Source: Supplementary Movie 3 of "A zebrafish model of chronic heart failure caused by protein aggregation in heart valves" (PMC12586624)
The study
The authors made a transgenic zebrafish line called tomato, in which a tph2 promoter fragment drives the red fluorescent protein DsRed (flanked by loxP sites, followed by ChR2-YFP), in the transparent casper background. They compare the hearts of tomato fish with those of DsRed-negative fish (called WT, also casper) at several ages.

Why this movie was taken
It is one of four movies of the heart in living fish at 14 days post-fertilization: WT in brightfield, WT in red fluorescence, tomato in brightfield (this one), and tomato in red fluorescence. It is the brightfield partner of the tomato fluorescence movie. It is a single view through a microscope, with a round field on black. No fluorescence channel is shown, so colours here should not be read as DsRed signal. There are no labels, clock or scale bar; frame interval, magnification and anaesthesia for this movie are not stated. 302 frames.

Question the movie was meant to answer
What do the heart region and its motion look like in brightfield in a tomato fish at this age, as a reference for the matching fluorescence view?

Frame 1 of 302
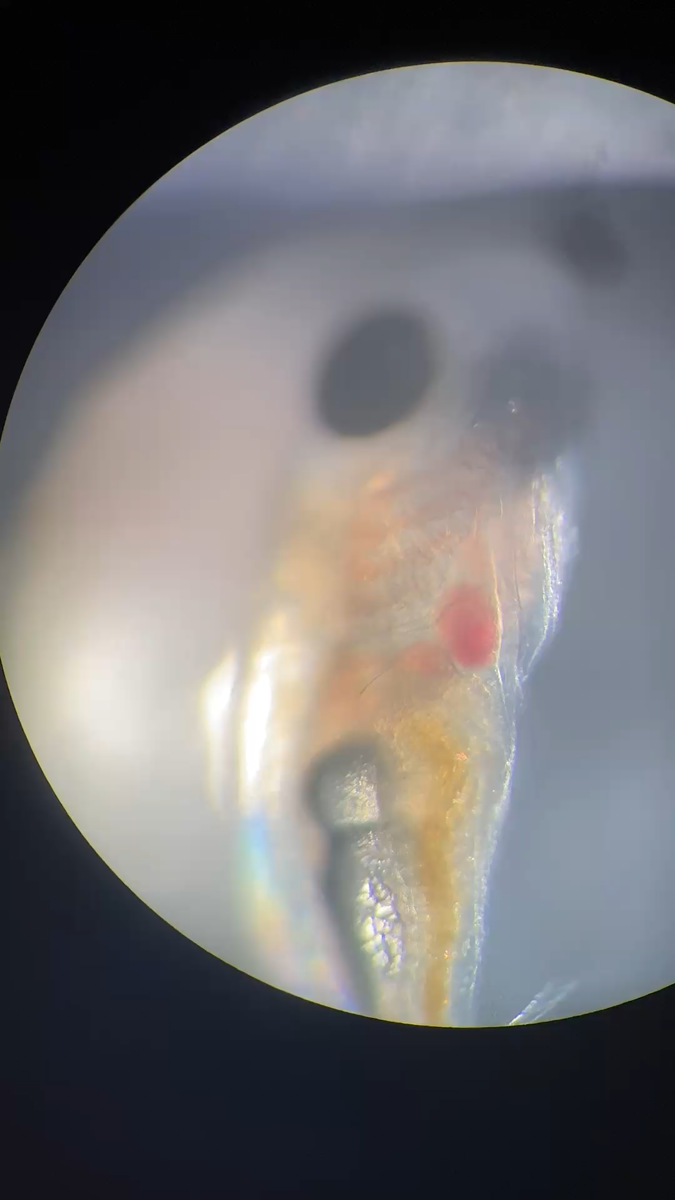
The heart of this 14-day-old tomato larva sits just behind the gills, close to the ventral body wall, as a compact, deep red oval full of blood. Haemoglobin in the red cells would account for that colour in brightfield, so it says nothing about DsRed. The oval holds at least one main chamber, but no chamber boundary is resolved. In this oblique view the atrium and ventricle could overlap. The paler red patch dorsal to it, toward the trunk, may be a second chamber or the venous inflow.

In the zebrafish heart, venous blood enters through the sinus venosus, the atrium fills the ventricle, and the ventricle ejects through the bulbus arteriosus toward the gills. Pacemaker cells at the venous end set the rhythm, and valves keep flow one-way.

The casper background lacks melanophores and most iridophores, which opens this window, while the retinal pigment epithelium keeps the eyes dark. Behind the heart lie the amber gut, probably coloured by food or bile, and the gas-filled, dark-rimmed swim bladder, whose constriction may separate two chambers.

The oval appears well filled here, but one frame cannot give phase, rate or the identity of a chamber. Later frames should show which parts empty and refill, and in what order.

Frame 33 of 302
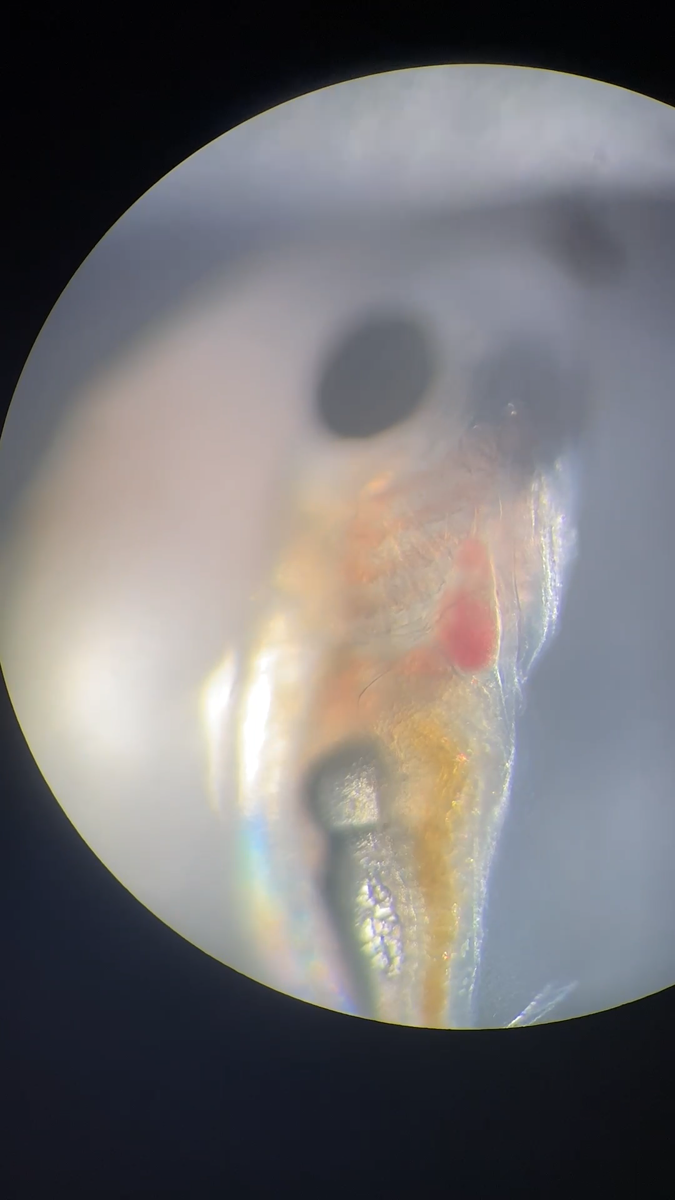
The heart is pumping, and at frame 33 a beat's worth of blood has just reached what is probably the bulbus arteriosus, the elastic outflow chamber. A red lobe extends from the oval toward the gills, where almost none was visible at frame 1. The lobe is now about as full as it gets in this interval.

Four beats show the order. Near frames 3, 11, 20 and 29 the trunk end of the oval draws in within about two frames and the dorsal patch turns deep red. At those moments the outflow lobe is at its faintest. The patch then pales, the trunk end refills, and the lobe fills over about four frames, peaking near frames 7, 15, 24 and 33.

Ventricular ejection should redden the bulbus while it happens, so the abrupt shortening of the trunk end is more likely atrial systole, with ventricular ejection following it. The trunk end is then probably atrium and the gill end, next to the outflow, ventricle. The patch could be more of the ventricle filled by the atrium, or the sinus venosus briefly holding blood back. Walls are unresolved, so these identities stay tentative.

The eye and swim bladder barely move, so these changes come from the heart. Without a frame interval, no rate can be given.

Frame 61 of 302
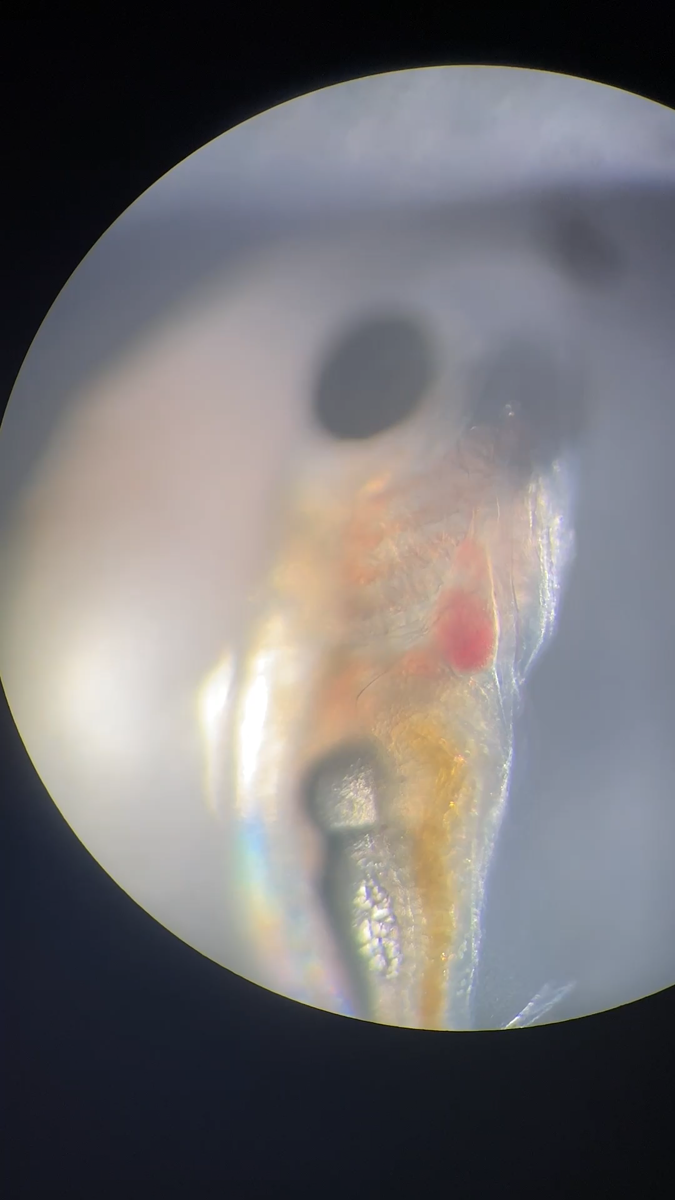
The bulbus is draining into the gill arteries while the atrium refills for the next beat. At frame 61 the oval is rounded and deep red, the dorsal patch is pale, and the outflow lobe is fainter than at frame 33. The blood that darkens the oval's trunk end is probably venous blood returning to the relaxed atrium.

Near frames 38, 47 and 56 the balance was reversed: the patch was deep red while the oval's trunk end was drawn forward, as expected if the atrium was contracting. Each time the outflow lobe was near its faintest, then filled to a peak four or so frames later, near frames 42, 50 and 59. Atrial contraction, ventricular ejection and bulbus drainage therefore follow one another in a fixed order.

Every atrial emptying is followed by one filling of the bulbus, about every nine frames, which suggests one-to-one atrioventricular conduction. Frame 33 and its equivalents mark the end of ejection into the bulbus.

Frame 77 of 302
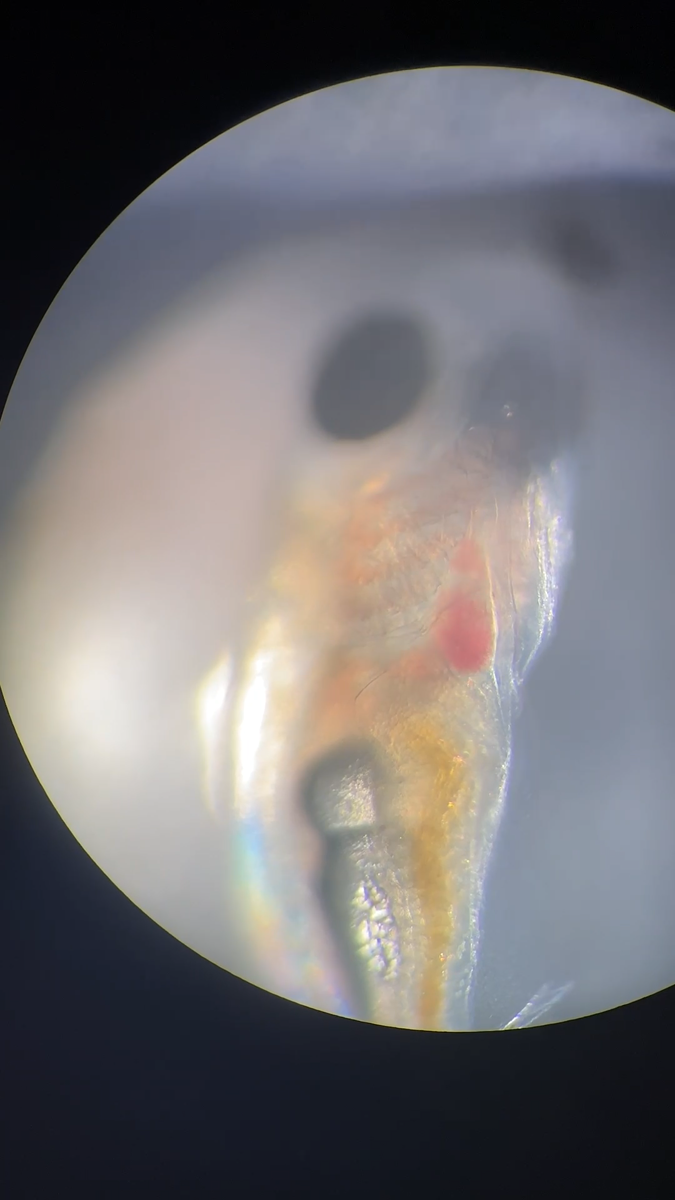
The ventricle has just finished loading the bulbus arteriosus, which at frame 77 is as full as in any recent beat. A distinct red lobe lies in front of the oval, separated by a narrow waist that may mark the outflow valve. The dorsal patch is pale, and the trunk end of the oval, probably the atrium, is already well refilled.

Two beats led here. The patch reddened and the trunk end drew forward at frame 64 and again around frames 72 to 74. The outflow lobe was near its faintest then, filled as the patch paled, and peaked near frames 68 and 77. That delay fits the atrium contracting first and the ventricle ejecting next.

The large oval beside a loaded bulbus does not mean a full ventricle. It probably shows an atrium filling during ventricular contraction, which is when venous blood can return to it. The roughly nine-frame rhythm continues with no pause or dropped beat, as expected if the venous pacemaker drives both chambers in a fixed ratio.

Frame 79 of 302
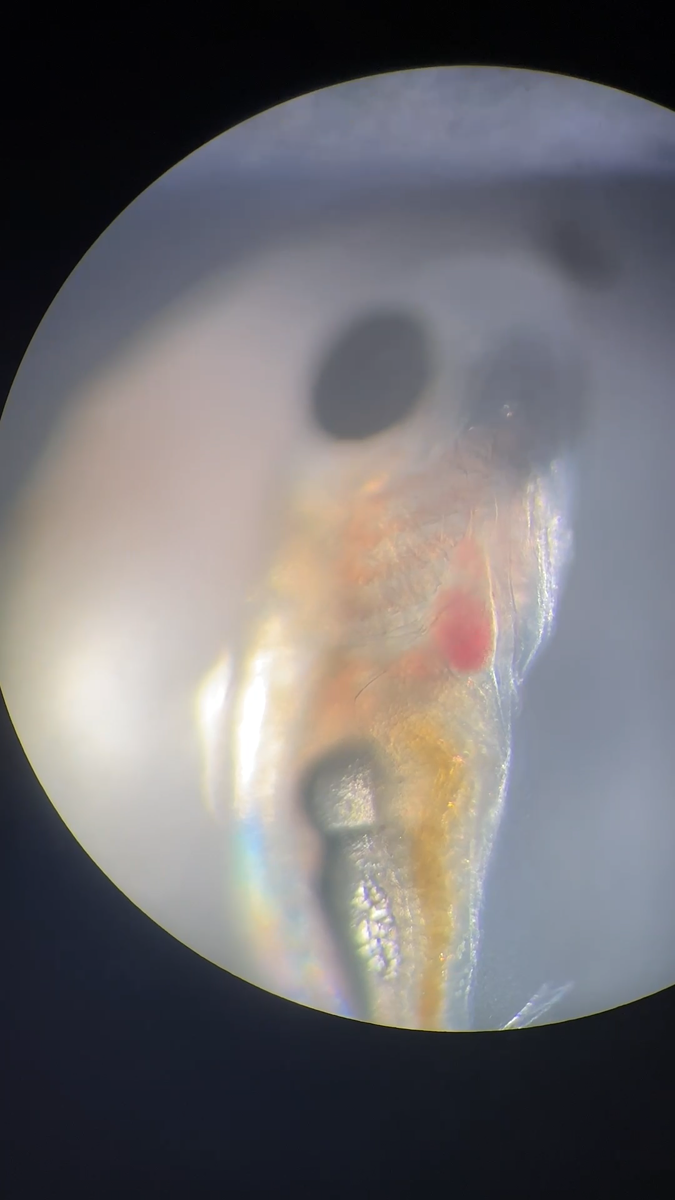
The bulbus arteriosus is emptying into the gill arteries, and no new blood is reaching it. Over these two frames the red lobe in front of the oval fades step by step to a faint pink. The oval does not shrink, and the dorsal patch remains pale.

The lobe was at its fullest at frame 77, so ejection has ended and the ventricle is probably relaxing. The bulbus is probably discharging the same beat's blood by elastic recoil. A closed outflow valve would keep that blood from running back, though the valve itself is not resolved. In other fish this compliant, non-contractile chamber shields the gill capillaries from high systolic pressure [PMC8596013].

The deep red trunk end of the oval, probably the atrium, keeps its blood during this time. Its content has not yet been passed forward, so the heart is between ejection and the next atrial contraction.

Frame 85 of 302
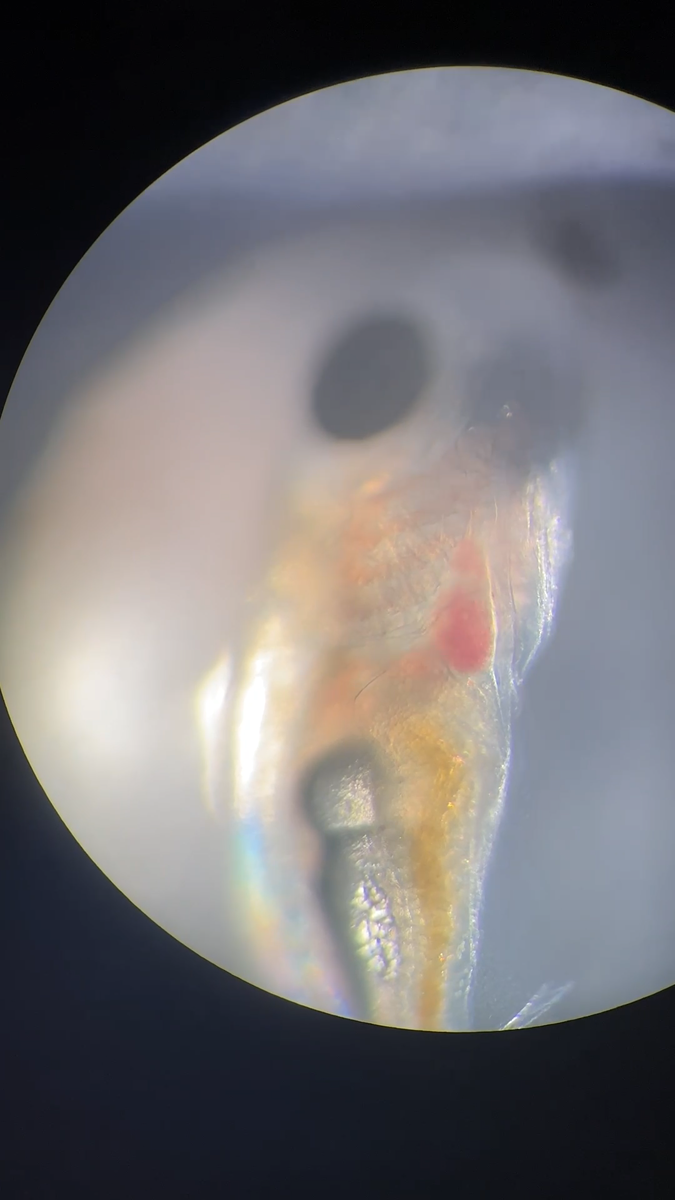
The heart completes most of one beat here: the atrium contracts, then the ventricle ejects. The oval is still full at frame 80. By frames 81 to 82 its trunk end has drawn forward and paled, while its gill end and the dorsal patch redden. This is probably atrial blood moving into the ventricle, and the bulbus is then at its faintest.

From frame 83 the patch pales, and from frame 84 the outflow lobe reddens. At frame 85 the lobe is still gaining blood beyond the narrow waist, so the ventricle is probably ejecting now. The trunk end of the oval has refilled meanwhile, as expected of an atrium that relaxes while the ventricle contracts. Ventricular shortening may help draw that venous blood in, though venous pressure alone could also do it.

The lobe's blood is therefore fresh, not retained from the previous beat. Frame 85 comes a little earlier in its cycle than frame 77, where the bulbus was already at its peak, so the beat still takes close to nine frames.

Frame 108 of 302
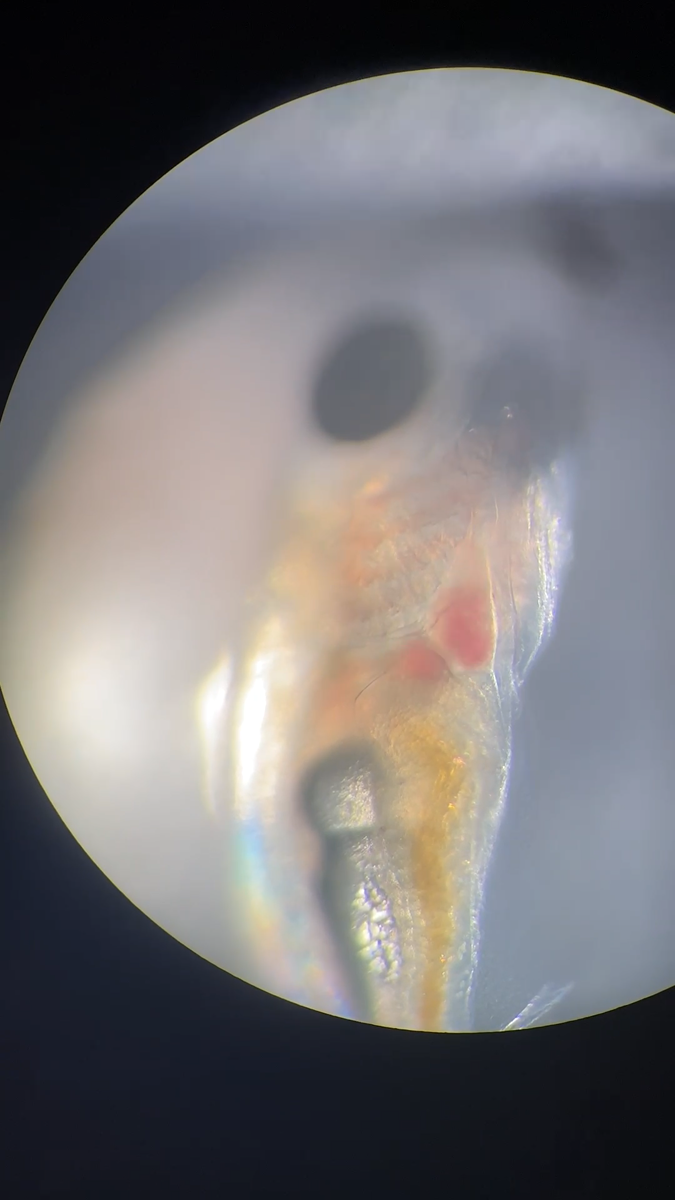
The heart continues its steady beat, and at frame 108 the atrium has begun the contraction that fills the ventricle. The dorsal patch is turning deep red, the trunk end of the oval is losing blood, and the bulbus has faded. Frame 100 shows a later point in the same phase, with the trunk end drawn well forward beside an equally red patch.

If the patch belongs to the ventricle, its reddening shows ventricular filling by the atrial kick. If it is the sinus venosus, the contracting atrium is blocking or reversing venous inflow for a moment. The gill end of the oval also gains blood in this phase, which fits a ventricle receiving blood there.

The bulbus was loaded and then drained once per beat: it filled to a peak near frame 95, faded over the next frames, and did the same around frames 103 to 107. Beats follow each other just under nine frames apart up to frame 100, with no arrhythmia.

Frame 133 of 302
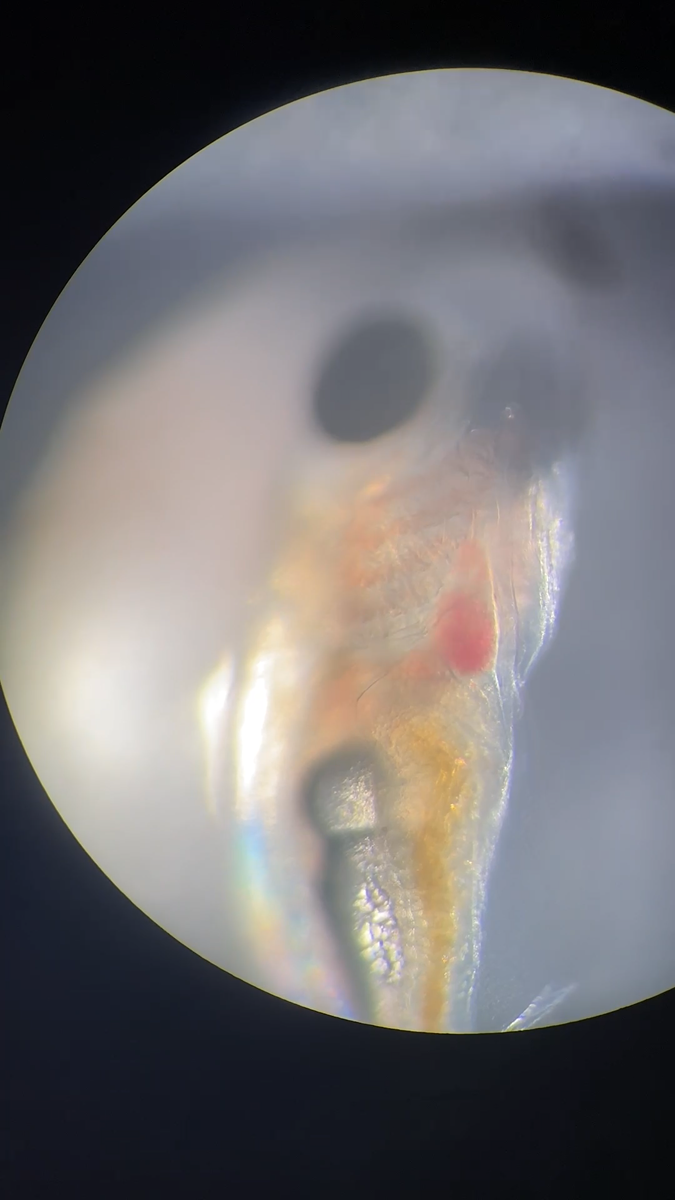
The heart goes on beating in the same order. At frame 133 the ventricle has just finished ejecting and the bulbus has begun to drain. The red lobe in front of the oval is still distinct but slightly paler than one frame earlier. The dorsal patch, reddening at frame 108, is pale, and the trunk end of the oval, probably the atrium, has refilled.

By frame 112 the bulbus had reddened and the patch paled, so the atrial contraction beginning at frame 108 was followed by ejection within about four frames. The bulbus drained by frame 116 and was loaded again at 121.

The patch's full phase is brief. It peaks near frames 109, 119 and 128, lasts two or three frames, and has half faded by frame 129. The atrium therefore contracts quickly, and the longer part of the cycle goes to atrial refilling and bulbus drainage. The beats are slightly longer than before, just over nine frames. The head stays still, so these remain cardiac changes.

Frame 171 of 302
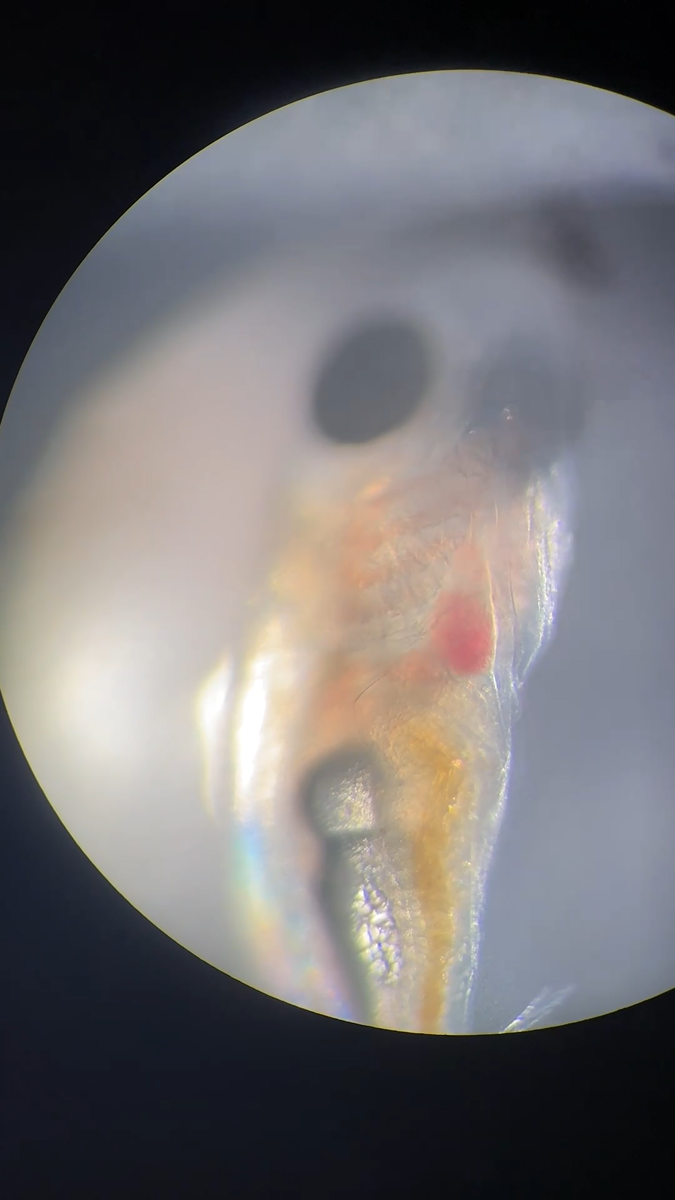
The heart keeps pumping in the same order, and by frame 171 the bulbus has sent much of its blood on to the gills while the atrium refills. The oval is full and rounded, the dorsal patch is pale, and the outflow lobe is fading, as at frame 79.

Four beats pass in this interval. The atrium contracts near frames 137, 146, 155 and 164: the patch turns deep red and the trunk end of the oval draws forward. After each, the patch pales, the trunk end refills and the bulbus fills, peaking near frames 140, 150, 159 and 168. Each atrial contraction is therefore followed by one ejection, with none missed.

The beats are 9.0 to 9.3 frames apart, a little longer than the 8.8 frames seen early on. This may be a slight slowing of the pacemaker, if the frame interval is constant. The still head rules out body movement.

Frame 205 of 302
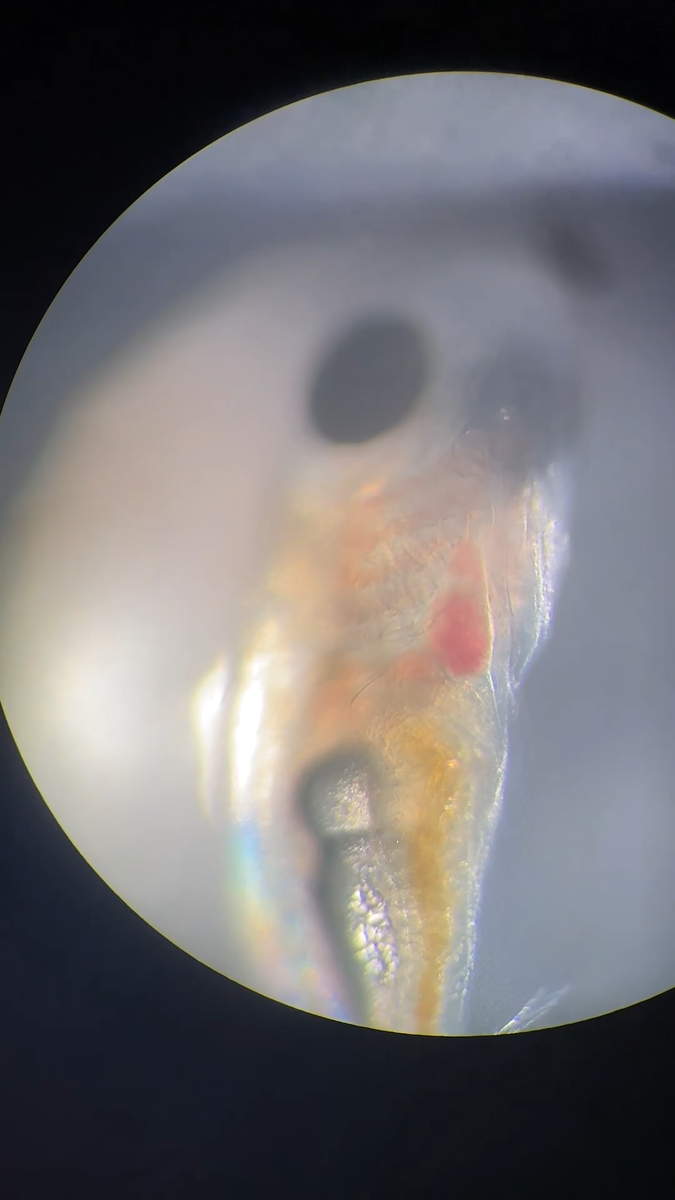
The heart is still cycling in the same order, and at frame 205 the ventricle is probably ejecting. The red bulbus lobe beyond the narrow waist is still gaining blood, having been at its faintest at frame 202. The dorsal patch has paled, and the trunk end of the oval, probably the atrium, is already refilling.

The atrium contracted near frames 174, 183, 192 and 202. At frame 182 the patch is red and the trunk end of the oval is drawing in. At frame 199, by contrast, the patch is pale and the oval full and rounded, so the atrium has not yet contracted. The bulbus filled after each contraction and drained before the next.

These beats are longer than before, 9.3 to 9.7 frames against 8.8 early in the movie. The slowing is slight, but it persists over several beats, so it is probably not a sampling effect. It could reflect the fish's state or anaesthesia, or a change in the camera's frame interval. Every atrial contraction is still followed by an ejection, so conduction holds.

